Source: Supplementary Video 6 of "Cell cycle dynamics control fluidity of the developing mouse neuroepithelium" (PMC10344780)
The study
The authors ask what controls how much cells rearrange in the epithelium of the developing mouse spinal cord, and whether this changes with developmental stage. They combine clone labelling, a computer model of the apical cell surface, live imaging and laser cutting of cell junctions.

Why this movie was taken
It is an example of the laser ablation test of single apical junctions, done at embryonic days E8.5 and E10.5; this one is E8.5. A whole living embryo carrying R26-ZO1-GFP was held in a fibrin gel at 37 °C and imaged on a spinning-disc microscope. The grey signal is ZO1-GFP, which marks tight junctions and so outlines the cells at the apical surface. Single panel, apical view, anterior left, dorsal up. A pulsed 355 nm laser cut a roughly dorsoventral (up-down) edge near its centre, along a 2 µm line oriented anterior-posterior (left-right), at t = 0 s. One frame every 1.5 s; the printed clock runs from -15.0 s to 60.0 s. Scale bar 10 µm.

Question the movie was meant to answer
What happens to the two vertices at the ends of the cut edge, and to the cells around it, after the cut, and how fast?

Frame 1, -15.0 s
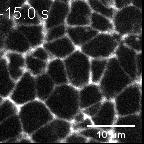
This is the apical face of the E8.5 neural epithelium, a pseudostratified sheet of progenitors. Each cell reaches the surface through a small apical end sealed to its neighbours by tight and adherens junctions. ZO1-GFP marks the tight junctions. In epithelia generally, an actomyosin belt lies alongside them and pulls along each edge, while adhesion and the pressure and elasticity of the cells resist. Where edges meet, usually three cells to a vertex, these forces balance. Neighbour exchange requires an edge to shrink to a point and a new one to grow, so edge tension helps determine how easily cells rearrange.

The cut will test that balance. If the edge is under tension, severing it should let its two vertices recoil apart, with an initial speed reflecting tension relative to drag.

The sheet is still intact, with a continuous junctional network and no gaps between cells. Apical ends range from about 3 to 7 µm across, perhaps partly because progenitors are at different cell-cycle stages. Many edges are nearly straight, compatible with tension but not a measure of it. ZO1 is uneven: it concentrates at many vertices and some edges, while other edges, including the short dorsoventral one near the middle of the close-up, are faint. ZO1 level alone does not report force.

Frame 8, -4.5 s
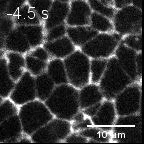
The epithelium stays in mechanical balance over these 10.5 s. Every vertex that can be followed keeps its position, no edge shortens to a point, and each cell keeps its neighbours and apical shape. This does not mean the junctions are slack: balanced pulling at each vertex would look just as still, which is why the cut is needed. Neighbour exchange in epithelia usually takes minutes to hours, so none is expected here. Any fast vertex separation right after the cut should therefore stand out from this baseline.

The weakest ZO1 edges, such as the thin one between two small cells sharing a rounded outline on the anterior side, waver in brightness and apparent curvature from frame to frame. With so little signal, noise and slight focus changes explain this better than junctions being lost or remodelled. Those two cells could be recent daughters of one division, but that is a guess from their shape.

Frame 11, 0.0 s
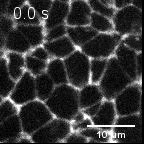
The epithelium is still in its pre-cut balance at 0.0 s. No junction near the centre has opened, no pair of vertices has moved apart, and neighbouring cells keep their apical shapes and contacts. The roughly dorsoventral central edges, about 5 µm long, still run unbroken between their vertices, with no local loss of ZO1.

Since recoil of a tensed edge normally begins as soon as its actomyosin is severed, this frame was probably captured just before the pulse, or too close to it for the vertices to have moved. It therefore says nothing yet about tension, but it gives the last resting vertex spacing against which recoil can be measured. At one frame per 1.5 s, much of the fastest movement could fall within the next interval.

The thin edge between the two small anterior cells now reads as a continuous line, supporting the view that its earlier wavering was weak signal and not junction loss.

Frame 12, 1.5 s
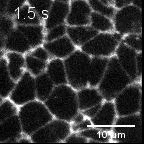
The cut has released tension stored in the central junction, and its two vertices have sprung apart. The edge that was severed had strong ZO1 along its ventral half and separated the large central cell from its narrower posterior neighbour. It has vanished except for stubs of about 1 µm at each end. The gap is far longer than a point cut would leave, probably because the severed ends retracted, with some bleaching.

Bleaching alone would not move the vertices. Their separation rises from about 5.2 to 6.3 µm, roughly 0.7 µm/s on average, and the peak was probably faster. The dorsal vertex is pulled about 0.4 µm dorsally. The ventral one moves about 0.8 µm, as much anteriorly as ventrally, lowering the roof of the cell beneath. Adjoining edges evidently kept pulling once the opposing pull was lost.

The two flanking cells now share one ZO1 outline, about 14% larger than their two apical areas before the cut. This shows that ZO1 along their contact is lost, not that the cells fused. The displacement falls off with distance: nearby vertices move 0.1-0.5 µm, while most of those 9 µm or more away move 0.1 µm or less. The 0.0 s frame did precede any recoil.

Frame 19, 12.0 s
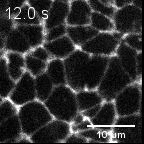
The tissue around the cut is still opening, but ever more slowly. Vertex separation rises from about 6.3 to 7.3 µm, at roughly 0.3 µm/s just after 1.5 s, 0.1 µm/s by about 4 s and 0.04 µm/s between 9 and 12 s. About half of the 2.1 µm opened so far came in the first 1.5 s. This decelerating curve fits viscoelastic recoil: the released tension works against drag from cortex and cytoplasm until neighbouring junctions and cells resist as strongly as they pull.

The ventral vertex does most of the moving, obliquely ventrally and anteriorly. It flattens the domed roof of the small cell beneath and shortens that cell dorsoventrally, so this neighbour probably yields more easily than those dorsal to the cut. The vertex's shift stretches the posterior part of that roof and shortens the anterior part, so the anterior part may pull harder.

The flanking cells' joint outline spreads too. Its anteroventral corner has moved about 0.7 µm outward since the cut and its posterodorsal corner nearly 0.4 µm, for an area about 26% above the pre-cut total, while the cells just dorsal and ventral to it shrink slightly. The surrounding cells keep their contacts.

ZO1 persists at both cut ends, brightest ventrally, but no new junction spans the gap and no ring of ZO1 closes around it. Repair, if it comes, is slower than recoil.

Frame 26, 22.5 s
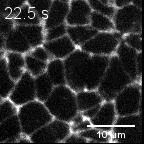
The tissue around the cut has nearly stopped opening, so the released tension is now almost balanced by the surrounding junctions and cells. Vertex separation gains about 0.2 µm in 10.5 s, from 7.3 to 7.5 µm. That is some 0.02 µm/s, far below the first interval's 0.7 µm/s, but it is a steady trend that the still pre-cut network did not show. It probably reflects viscous creep or slow yielding of the neighbours. The small ventral neighbour keeps its flattened roof and does not spring back, so the balance is shifting to a new shape.

A compact ZO1 spot with a short stub sits at the ventral vertex, and a weaker one at the dorsal vertex. They are probably retracted ends of the severed junction. No new junction spans the gap. The joint outline of the flanking cells widens slightly more, to about 31% above the pre-cut area, so neither repair nor purse-string closure is visible.

The ventral half of that outline's posterior edge is losing ZO1 signal faster than distant junctions bleach. It could be shedding ZO1 under stretch or tilting out of focus. The small anterior cells keep their shapes and contacts, supporting a mainly local response.

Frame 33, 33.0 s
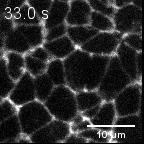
The tissue around the cut has settled close to a new force balance, with only slow creep left. Vertex separation goes from about 7.5 to 7.6 µm, roughly 0.01 µm/s. About four-fifths of the opening so far came within 12 s, and the 21 s since then added only some 0.3 µm. On this timescale the surrounding network resists mainly like a viscoelastic solid. A freely flowing sheet would probably keep opening faster.

The ventral neighbour keeps its flattened roof, and compact ZO1 remains at both vertices, so the adjoining junctions are still anchored there and can carry load. The flanking cells' joint outline neither narrows nor brightens into a ring, and no junction crosses the gap. In other epithelia, actomyosin recruitment and junction repair usually take minutes, so their absence at 33 s does not mean repair has failed.

No cell has changed neighbours beyond the lost contact: releasing one edge deforms the sheet locally without triggering rearrangement.

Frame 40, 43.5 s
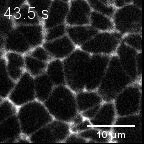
The tissue around the cut stays close to its new force balance. The two vertices are 7.6 to 7.65 µm apart, and any gain over this interval is only about 0.05 µm, too small to separate from measurement error. This strengthens the reading that the surrounding junctions and cells carry the load the cut edge once bore, with little viscous creep. Of the total opening of roughly 2.4 µm, the first 1.5 s gave a little over two-fifths.

The vertices have not been drawn back together, the small ventral neighbour keeps its flattened roof, and no ZO1 edge separates the two flanking cells. Contraction strong enough to close the gap, or rebuilding of the junction, is therefore not yet evident. Their joint outline is still about a third larger than the two apical areas before the cut, and the cell anterior to it has been squeezed by nearly a tenth.

In the two small anterior cells, the thin shared edge varies in brightness between frames but never disappears, and their outlines hold, again fitting weak signal or focus, not remodelling.

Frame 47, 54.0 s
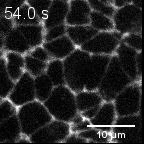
The tissue around the cut remains close to its new force balance. The two vertices are about 7.65 µm apart and gain no more than a few hundredths of a micrometre over the interval, so creep is barely detectable and there is no active re-closure. The surrounding junctions probably still carry the redistributed load.

The ventral vertex keeps a short ZO1 spike pointing into the gap. It is probably what remains of the severed junction, and because it does not lengthen, it is not evidence of regrowth.

The flanking cells still share one outline, but the ventral half of its posterior edge has kept dimming. It now has well under half the signal it had just after the cut, while that edge's dorsal end and distant junctions have lost only about a fifth or less. Bleaching alone cannot explain this local loss. ZO1 may be leaving a stretched or laser-damaged edge, or the edge may be tilting out of focus. The line is still continuous and in place, so a second junction has not failed.

Away from the cut, a very faint oblique ZO1 line persists within what looks like one large anterior-dorsal cell. It keeps its position and dims roughly as other junctions do, so it is probably a weak junction between two cells.

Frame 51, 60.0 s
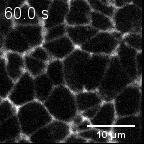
The tissue around the cut ends the recording near the same force balance, with its two vertices about 7.7 µm apart. From 22.5 s to here they have crept apart by only about 0.2 µm, near 0.005 µm/s, and never drew back together. No junction spans the gap, no ring of ZO1 gathers around it, and the ventral spike stays short. Any repair must take longer than this one-minute window.

The faint oblique line in the large anterior-dorsal outline is weak but still there, supporting a real, ZO1-poor junction.

Overall, this E8.5 edge carried tension: its release opened the vertices by about 2.5 µm, a little over two-fifths of it within 1.5 s, and deformed mainly the immediate neighbours without further rearrangement. The flanking cells' joint outline ended over a third larger than their two apical areas before the cut, while the cells bordering it to the anterior, dorsal and ventral sides shrank by up to a tenth. The 0.7 µm/s average is probably below the true initial speed, which depends on drag as well as tension. One cut therefore cannot give the tension itself; comparing stages needs many cuts, and drag must be considered too.

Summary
Neural progenitors meet at the apical surface through junctions whose pull is balanced at shared vertices. From -15.0 to 0.0 s this network held still, with the central edge about 5.2 µm long. Cutting the edge removed one side of that balance. By 1.5 s most of the ZO1 along it was gone, and its vertices stood 6.3 µm apart. Separation then slowed, reaching about 7.3 µm by 12 s and 7.5 µm by 22.5 s, and crept to about 7.7 µm by 60 s.

The adjoining junctions probably pulled the vertices apart until surrounding cells resisted almost equally, mainly as a viscoelastic solid with slow creep. The small ventral neighbour lost its domed roof and became flatter and slightly wider along the anterior-posterior axis. The two flanking cells lost their visible shared junction, which does not mean they fused. Their joint outline ended over a third larger than their two apical areas before the cut, while most bordering cells shrank by up to a tenth. Cells farther away changed little, and all kept their contacts. Neither junction repair nor a closing ZO1 ring appeared within a minute.

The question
The movie answers clearly for this one edge. Its vertices recoiled apart by about 2.5 µm, a little over two-fifths of it in the first 1.5 s (0.0 to 1.5 s frames), and about four-fifths by 12 s. Afterwards they opened only slowly, by about 0.2 µm from 22.5 to 60.0 s, and never closed. The edge was therefore under tension. Deformation was largest in the nearest cells and faded with distance, and no further rearrangement followed.

The speed is only partly answered: 0.7 µm/s is an average over one frame interval, so the initial speed was probably higher. Absolute tension and any difference from E10.5 cannot be judged from one cut, because drag also affects recoil.

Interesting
1. The ventral vertex moved about twice as far as the dorsal one, and nearly as much anteriorly as ventrally. The small ventral cell's roof stretched posterior to this vertex and shortened anterior to it. The anterior roof junction may pull harder, or the small ventral cell may resist less. I am confident of the asymmetry in this cut, not of its cause. Repeated cuts with myosin imaging would test whether it is systematic.

2. The posterior edge of the flanking cells' joint outline lost ZO1 signal along its ventral half, to well under half of its level just after the cut, while its dorsal end and distant junctions dimmed far less. ZO1 may be leaving a stretched or laser-damaged junction, or that margin may be sinking out of focus; I have low confidence between them. Z-stacks with a membrane marker would tell.

3. A ZO1 spot or short spike persisted at the ventral vertex through 60 s. It could be a retracted remnant or a site for later repair; a remnant seems likelier because it did not grow. Longer imaging with membrane and F-actin reporters would distinguish them.

4. Some ZO1 edges are very weak but persist throughout, including one between two small anterior cells and an oblique one across the large anterior-dorsal outline, which is therefore probably two cells. They might be young junctions between daughters, with low confidence. Tracking divisions with a membrane marker would test this.

